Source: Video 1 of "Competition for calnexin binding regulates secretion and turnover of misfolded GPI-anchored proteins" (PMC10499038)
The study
The authors use fluorescently tagged misfolded GPI-anchored proteins, including prion protein mutants, in cultured mammalian cells. They perturb protein synthesis, degradation and chaperones to ask what controls how these proteins are held in, or leave, the endoplasmic reticulum (ER).

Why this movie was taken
It tests a human prion disease mutant, PrP M129V F198S (Gerstmann-Straussler-Scheinker disease), alongside the artificial mutant used in most of the paper. Normal rat kidney (NRK) cells were transiently transfected with YFP-PrP M129V F198S and Cerulean-GalT (CER-GalT), a Golgi marker. They were treated with 10 µM NMS-873, which inhibits VCP/p97 and so blocks ER-associated degradation. Three stacked panels show the same field: YFP-PrP M129V F198S in grey (top), Cer-GalT in grey (middle) and the merge (bottom; apparently prion protein green, Golgi marker red). Spinning disk confocal, live cells at 37°C, one image every 10 min; printed clock 0 to 190 min after treatment. Scale bar 10 µm. No untreated control is shown in this movie.

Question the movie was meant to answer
Does the distribution of the mutant prion protein, relative to the Golgi marker, change during NMS-873 treatment, and if so when and where?

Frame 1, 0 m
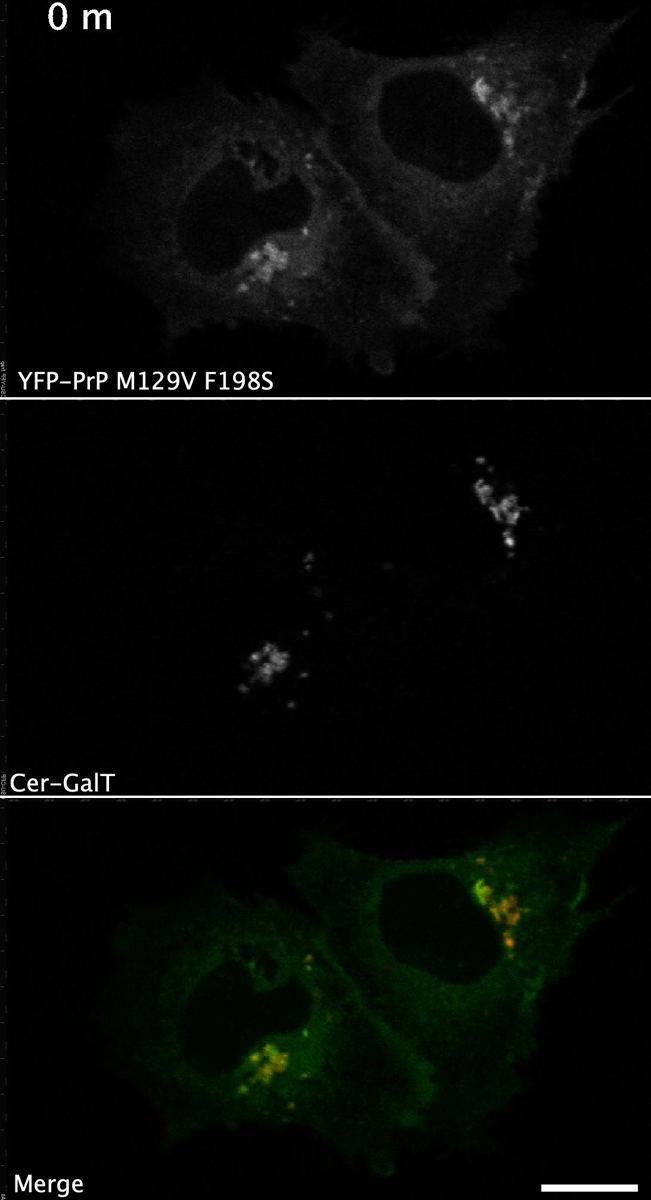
The two NRK cells are making a misfolded, GPI-anchored prion protein. Nascent PrP enters the ER, where it folds, is glycosylated and receives its lipid anchor; chaperones and cargo receptors then influence whether it stays or leaves in COPII vesicles for the Golgi. F198S is known to destabilise the PrP fold. In other work, misfolded GPI-anchored proteins were mostly poor substrates for ER-associated degradation, and under ER stress they could be exported through the Golgi to the cell surface and then lysosomes. NMS-873 stops VCP/p97 from extracting ERAD clients, so unfolded proteins should build up in the ER; the test is whether that changes where this mutant resides.

At time zero, the mutant is divided between compartments. A dim, diffuse YFP-PrP signal fills the cytoplasm around the dark nuclei, consistent with an ER pool, although individual tubules are not resolved. Brighter PrP clusters beside each nucleus overlap much of the GalT-labelled Golgi, so some protein has already left the ER. Faint PrP along the cell margins and contact suggests a surface pool, and a few GalT-poor puncta are probably endosomes, lysosomes or other carriers. Any response must therefore be read as a shift from this mixed baseline, not from pure ER retention.

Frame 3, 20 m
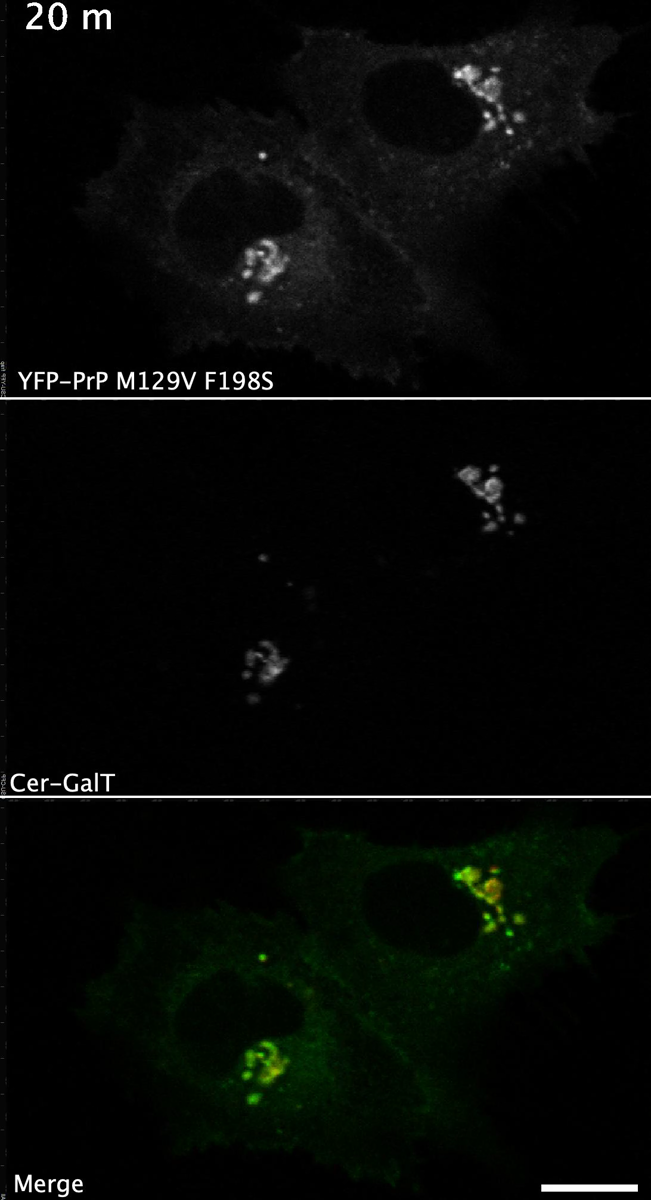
Within 20 minutes of p97 inhibition, the mutant prion protein is concentrating in the Golgi, as expected if misfolded protein leaves the ER faster than the Golgi passes it on. In both cells PrP brightens in the GalT-labelled membranes by 10 min and by about half by 20 min. GalT does not brighten in parallel, so simple Golgi compaction or refocusing is a poor explanation. Timing fits other work, where acute ER stress moved a misfolded PrP to a perinuclear site in 10 to 30 min and also released F198S PrP (PMC4121523). The cells differ at the source: the ER-like haze dims around the upper cell's nucleus, but in the lower cell it has not yet dimmed beside the Golgi, so ER depletion is visible in only one of them.

The Golgi elements also become rounder, some ring-like, perhaps swollen by cargo; p97 also acts in Golgi membrane fusion, so the inhibitor may alter their shape directly. PrP-rich, GalT-poor puncta now sit beside the Golgi, probably post-Golgi carriers or endosomes, though pre-Golgi intermediates are possible. PrP at the cell contact and the upper cell's side margin fades, so the frames show no surface accumulation yet.

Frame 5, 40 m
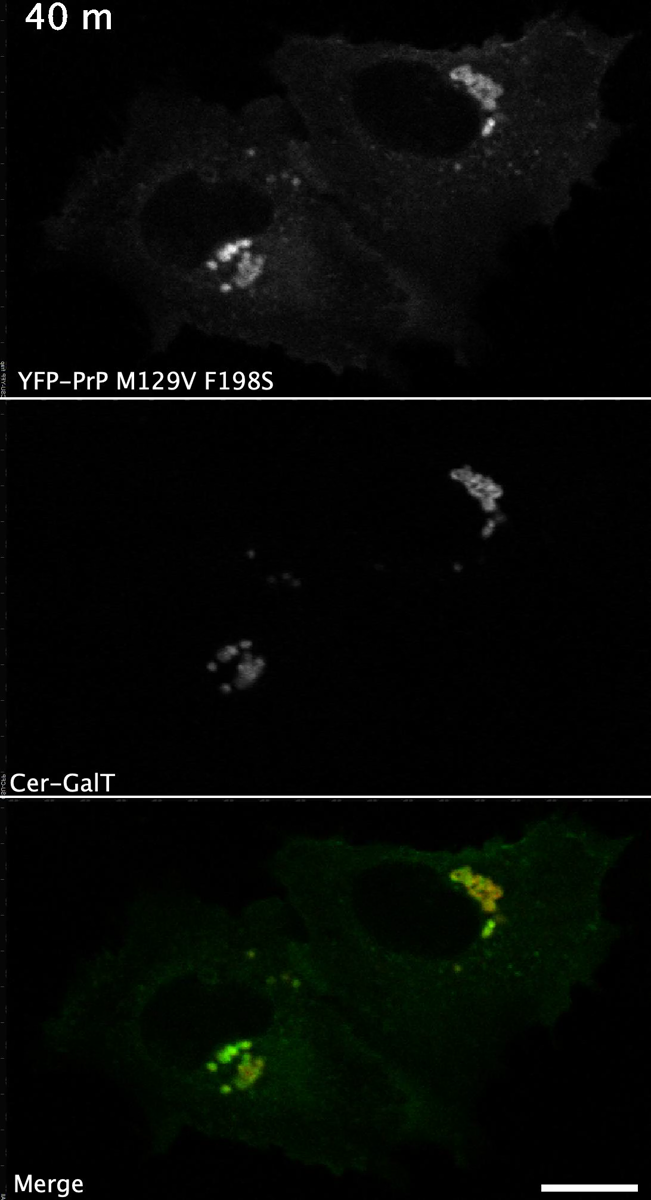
The mutant prion protein is no longer simply filling the Golgi; cargo and resident enzyme are separating within it. In the lower cell, PrP concentrates in a few round elements against the nucleus, while neighbouring GalT-rich membrane holds relatively less. The upper cell's scattered elements gather into a compact cluster, relatively GalT-rich apart from a PrP-bright spot at one end. Golgi PrP holds a plateau in the lower cell but has begun to fall relative to GalT in the upper one, where the ER-like haze has also thinned, so a falling ER supply probably contributes there. The lower cell still keeps a dense haze beside its Golgi.

The PrP-rich elements could be trans-Golgi domains sorting cargo for export, though GalT-poor early Golgi or altered Golgi fusion remain possible. Most still carry some GalT, so my earlier "GalT-poor puncta" are better read as PrP-enriched Golgi-related membranes. A few outlying puncta carrying both proteins may be Golgi fragments or endolysosomes. By 30 min a thin PrP line appears along the upper cell's free edge, near the Golgi, a first hint of surface delivery, although that edge is also folding. The cell contact shows no gain.

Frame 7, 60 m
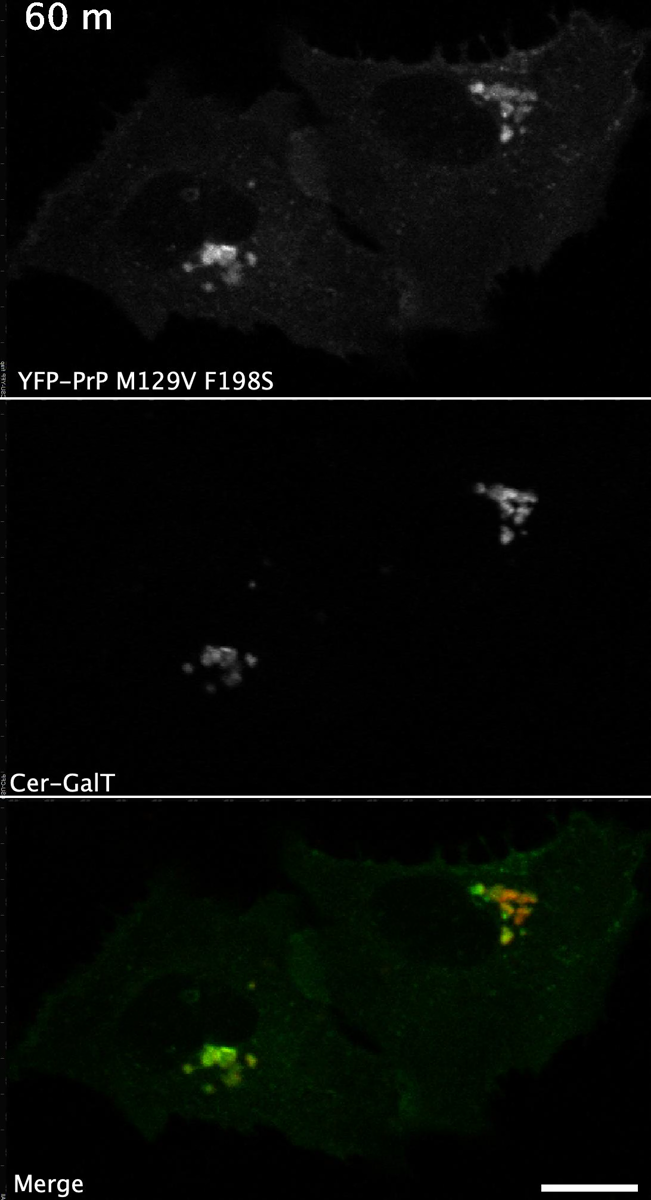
The mutant prion protein now shifts from an ER-like toward a surface-like distribution, and the upper cell's Golgi empties back to about the PrP level it started with. The perinuclear haze that marked the ER thins in both cells, though the lower cell still keeps some beside its Golgi. At 50 min PrP outlines part of the cell contact. By 60 min it marks thin projections along the upper cell's free edge and a broad patch where the cells meet, probably overlapping membranes. The nuclei also stand out less, as expected if plasma membrane signal replaces ER signal. A focus shift could contribute, and the cells are still spreading, which thins the diffuse signal; edge movement and overlap can brighten margins, so the surface gain is tentative.

In the upper cell, most Golgi elements become relatively GalT-rich as PrP drains from them, leaving PrP concentrated at the nuclear-side tip and a few small spots. The lower cell lags: its PrP-rich elements coalesce beside the nucleus and regain GalT overlap, so the earlier cargo-enzyme separation was not a stable sorting state. A small GalT-poor PrP ring, visible since 40 min at that nucleus's far edge, now projects over the nucleus and may be an enlarged endosome.

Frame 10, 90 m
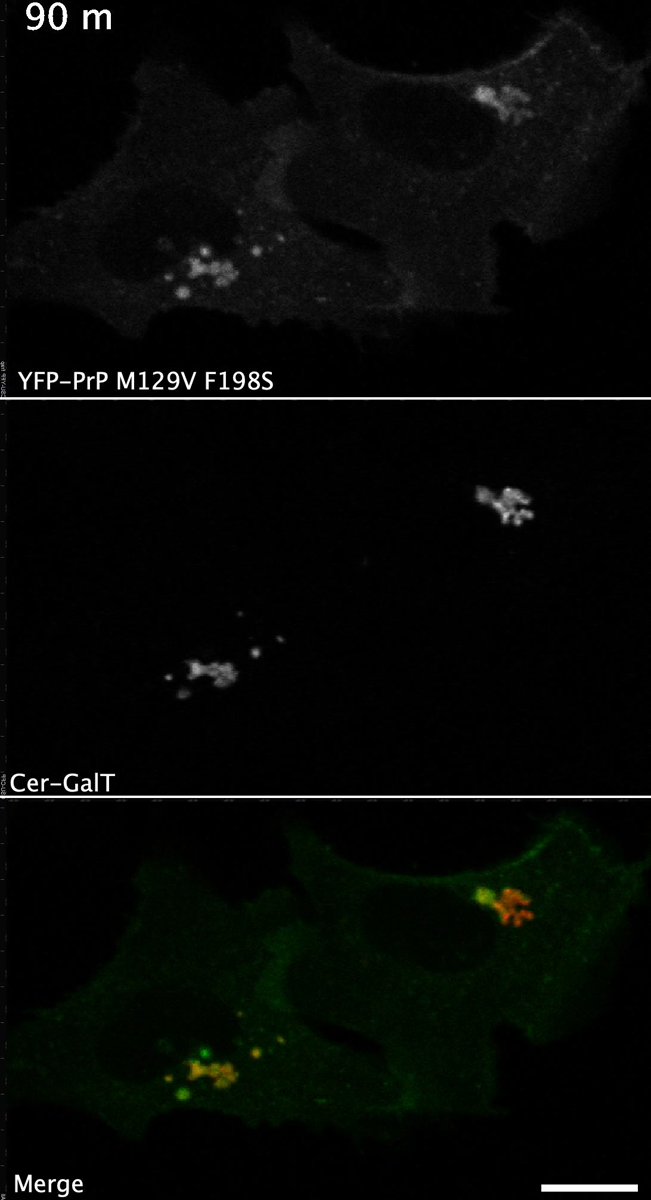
The lower cell is now clearing the mutant prion protein from its Golgi, starting about 20 minutes after its neighbour. Its bright perinuclear cluster dims through 70 and 80 min, while GalT persists, leaving membranes relatively richer in the resident enzyme. The ER-like haze beside this Golgi thins over the same minutes and by 80 min is little brighter than the outer cytoplasm. Its ER therefore probably emptied later than the upper cell's, which would explain the delay. The upper cell drains further, except for the PrP-rich nuclear-side tip, which dims and gains GalT overlap by 90 min. PrP in the outer cytoplasm hardly changes, so bleaching alone is unlikely; exit probably now exceeds a falling ER supply, perhaps because stress signalling has also slowed translation.

PrP now traces a thin continuous line along the upper cell's free edge, strengthening the case for surface delivery, although its projections have retracted and membrane curvature could add signal. The contact patch changes shape without clearly brightening. Beside the lower Golgi, a round PrP body with almost no GalT is probably a post-Golgi carrier or endosome, while another holds some GalT. The small outlying puncta carrying both proteins look more like Golgi fragments. Acid quenching of YFP may hide a lysosomal pool.

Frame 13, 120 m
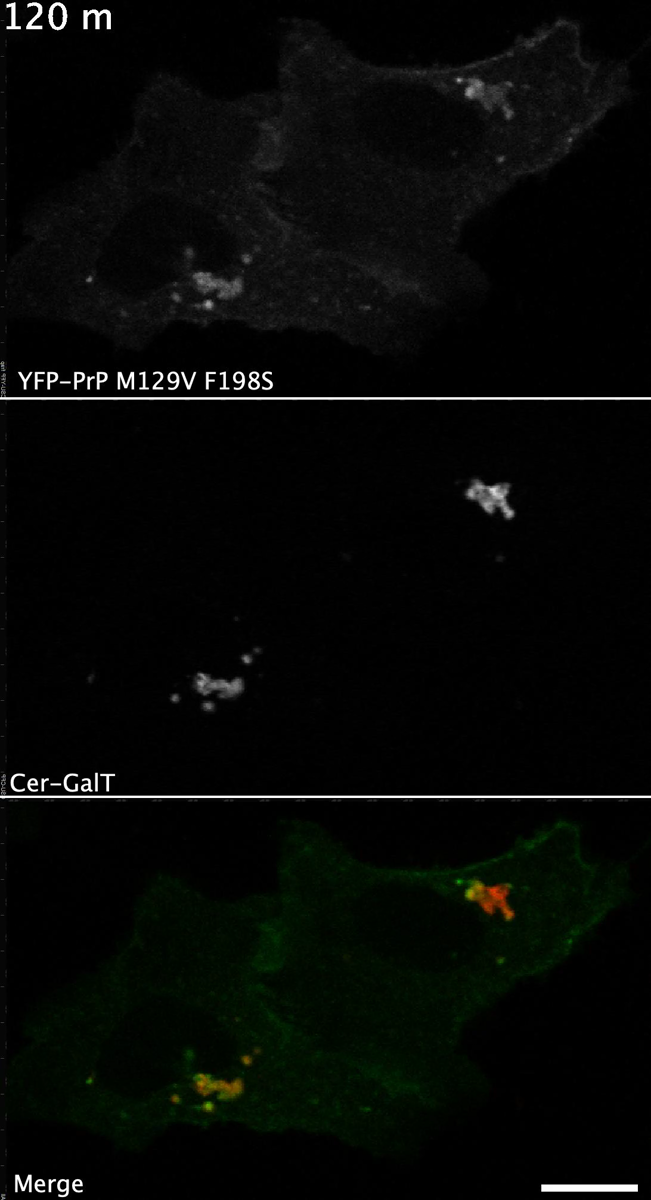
The mutant prion protein keeps leaving the Golgi, now more slowly, with some of it in PrP-rich compartments alongside. In the lower cell, two such bodies flank the Golgi and are brightest at 100 min, then shrink or dim by 120 min, while GalT stays in the main cluster. Both are PrP-enriched but carry some GalT where they touch the Golgi, so they may be trans-Golgi-derived domains or carriers, or endosomes overlapping it, that fill and then empty; a single-frame peak could also be a body crossing the focal plane. In the upper cell the PrP-rich tip shrinks, and small puncta with almost no GalT appear beside it at 110 min, probably carriers or endosomes. The remaining Golgi is strongly GalT-rich.

PrP still lines the upper cell's free edge and now marks more of its side margin, which supports a surface pool. The contact is less informative, because the cells press together and close the gap between them, so overlapping membranes add signal. Fine PrP puncta in the periphery could be secretory carriers or endocytosed surface protein; their direction of travel cannot be read at 10-minute intervals.

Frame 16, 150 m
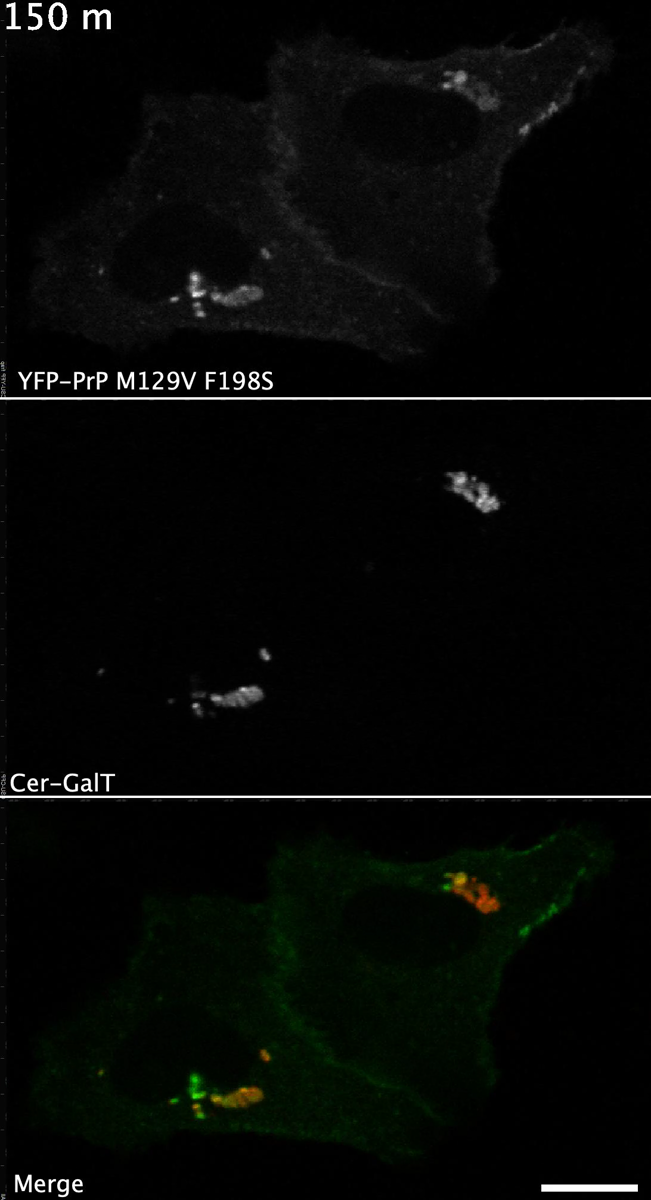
The mutant prion protein is now gathering in post-Golgi compartments. In the lower cell, a small group of PrP-rich, mostly GalT-poor bodies beside the nucleus brightens from 130 min, and by 150 min outshines the Golgi, which has compacted into a GalT-rich ribbon with moderate PrP. These are probably endosomes collecting protein retrieved from the surface, since misfolded GPI-anchored proteins in other work reach lysosomes by that route. Direct delivery from the trans-Golgi is also possible. Their brightness suggests they are not yet acidic enough to quench YFP. This renewed accumulation weakens my earlier idea that such bodies simply fill and empty.

In the upper cell, PrP spots appear along the side margin at 130 min and become a row of bright patches by 150 min. They could be peripheral endosomes or folded plasma membrane, as this edge is also pulling inward. Its Golgi stays GalT-rich, with little change in PrP. The lower stretch of the cell contact sharpens into a continuous PrP line, consistent with a surface pool.

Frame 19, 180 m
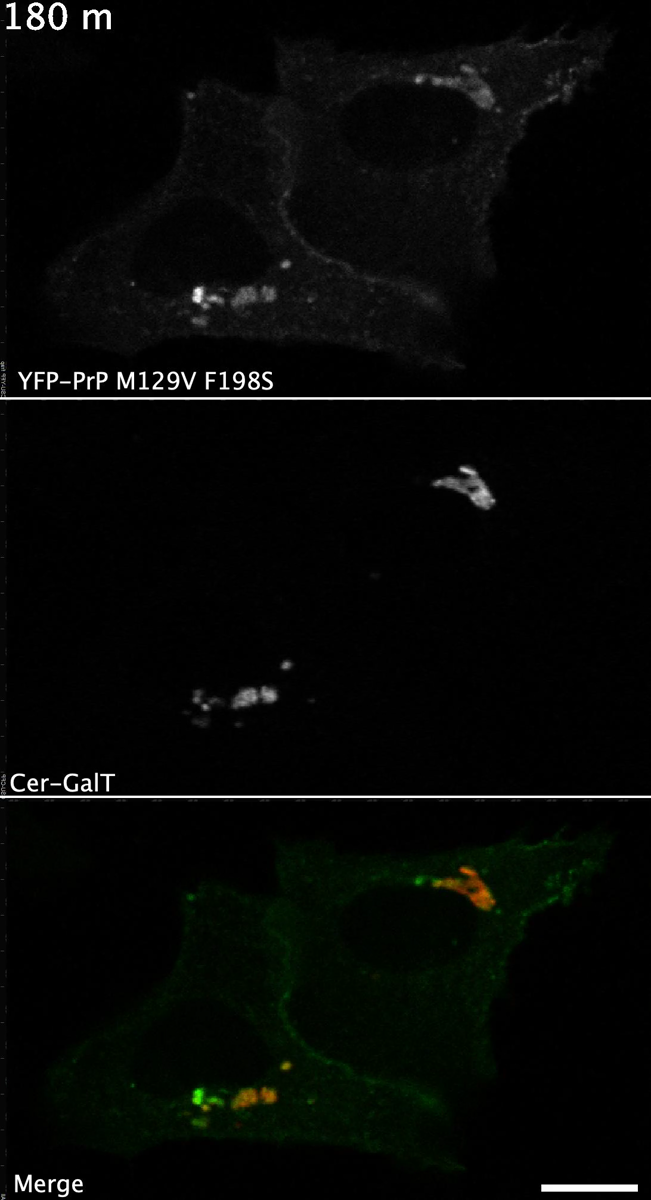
The mutant prion protein has settled into a slower-changing late distribution, shared between the probable cell surface, PrP-rich bodies and a GalT-rich Golgi that still holds some PrP. In the lower cell, the GalT-poor bodies beside the nucleus merge or crowd into one bright cluster by 160 min, then separate into a bright spot and dimmer neighbours by 180 min. Their growth has therefore levelled off, as expected if arrival is now matched by onward transport, degradation or acid quenching of YFP. GalT, barely detectable in the brightest body at 160 min, becomes visible there by 170 to 180 min, so Golgi-related membrane now mixes with it or overlaps it.

In the upper cell, the Golgi draws out along the nucleus. A GalT-poor PrP punctum is already apart from its tip at 160 min, about 3 µm away, and brightens there by 180 min with little movement. It fills where it sits rather than being seen to bud from the tip, which fits an endosome or a stationary carrier.

PrP at the cell contact sharpens into a thin line reaching further up, supporting a surface pool, although less membrane overlap also sharpens it. The line along the upper cell's free edge weakens, so surface signal is not rising everywhere. The side-margin patches become a lacy pattern as that edge retracts, which favours folded plasma membrane over endosomes.

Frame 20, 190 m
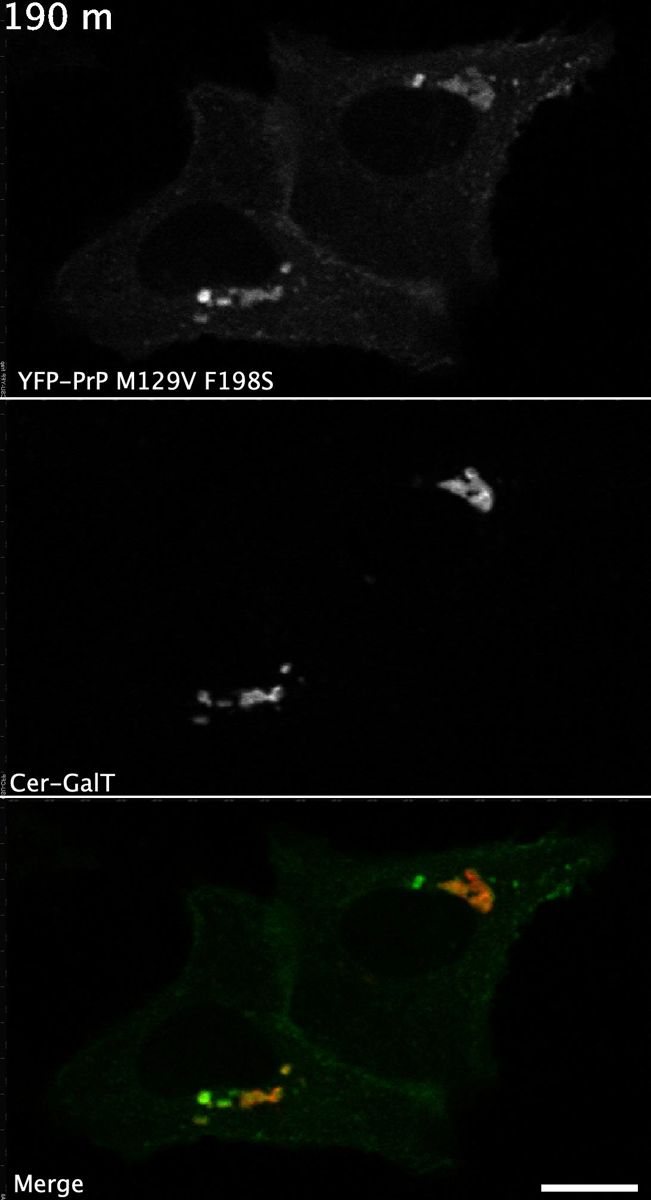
The mutant prion protein stays in its late distribution, but the brightest bodies now differ between the cells. In the upper cell, the punctum beyond the Golgi tip brightens, with almost no GalT, and the gap between them widens to about 3.5 µm as the GalT-rich Golgi shortens. This supports a separate carrier or endosome still receiving protein, though refocusing could contribute. In the lower cell, the brightest body rounds up in a row of smaller bodies leading toward the Golgi, and its GalT signal has risen sharply. It is therefore less distinct from the Golgi than before: it may be gaining Golgi-derived membrane, may be an endolysosome receiving Golgi protein, or may simply overlap a Golgi element.

The contact line broadens again, so its earlier sharpening probably reflected membrane geometry more than added surface PrP. The lacy side-margin pattern breaks into puncta, some further inside the cell, making endosomes more plausible than I allowed.

Overall, PrP filled the Golgi by 20 min as ER-like haze thinned first in the upper and later in the lower cell, then drained at different times toward probable surface and endolysosomal pools. Without an untreated control, the movie cannot attribute this sequence to p97 inhibition.

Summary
Misfolded GPI-anchored proteins in the ER can be retained, degraded or exported through the Golgi; NMS-873 blocks p97-driven extraction for degradation. At 0 min, mutant PrP was already divided between a perinuclear, ER-like haze and the GalT-labelled Golgi, with a faint surface signal. By 20 min, PrP in both Golgis rose by about half without a matching GalT rise. The haze thinned first in the upper cell (by 20 to 40 min) and later in the lower one (levelling by about 80 min). PrP and GalT were partly separated within the Golgi at 40 min. PrP relative to GalT then fell below its starting value by about 60 min in the upper cell and 80 min in the lower, and kept falling until about 110 to 130 min. Thin PrP lines at the upper cell's free edge from 30 min, clearest at 80 to 140 min, suggest surface delivery. From 130 min, GalT-poor bodies brightened beside the lower Golgi; by 160 min a similar punctum lay beyond the upper Golgi's tip and brightened in place. These are probably endosomes or trans-Golgi-derived carriers. The lower cell's brightest body, nearly GalT-free at 140 min, clearly carried GalT at 190 min.

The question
Yes, the distribution changes, but the movie answers only partly. PrP rises in the Golgi at 10 to 20 min, stays high to 40 min (longer in the lower cell), and falls relative to GalT by 90 min. At 150 min the lower cell's brightest PrP lies in GalT-poor bodies; at 190 min the upper cell's brightest body is GalT-poor but the lower cell's is not. The Golgi phase is clear because GalT provides an internal reference. Departure from the ER is inferred from the lost haze, since no ER marker is present. Its order and early timing match stress-induced export of misfolded GPI-anchored proteins, which other work showed for F198S PrP too (PMC4121523). The surface gain is tentative, because edges and overlap also changed, and the late bodies are unidentified. Two cells without an untreated control cannot show that p97 inhibition caused the sequence; in that earlier work, transient expression of PrP mutants itself caused ER stress, and early after transfection a misfolded PrP was exported.

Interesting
1. The lower cell starts emptying its Golgi about 20 min after the upper one and reaches half-emptying 10 to 15 min after it. Its ER-like haze also persists longer, so the delay probably begins at ER release. The lag is fairly clear, its cause (expression or stress level) unknown. Many cells could be tracked with a stress reporter, using a synchronised ER-release version of PrP.

2. Golgi elements change from scattered pieces to rounded, sometimes ring-like elements by 20 to 40 min, then more compact or elongated masses by 150 to 190 min. Cargo load or lost p97-dependent membrane fusion could cause this. I am moderately sure of the shape change, though focus contributes. Cells expressing GalT alone, with and without NMS-873, would separate these causes.

3. PrP concentrates in elements at one end of, or beside, the GalT-rich Golgi before separate bodies appear. These could be trans-Golgi exit sites, but no body was seen to bud off: the late upper punctum was already apart when first seen, and a GalT-free body lay beside the lower Golgi by 80 min. Faster imaging with TGN46, Rab5 and LAMP1 markers, plus surface-antibody uptake, would distinguish direct Golgi exit from endocytosis.

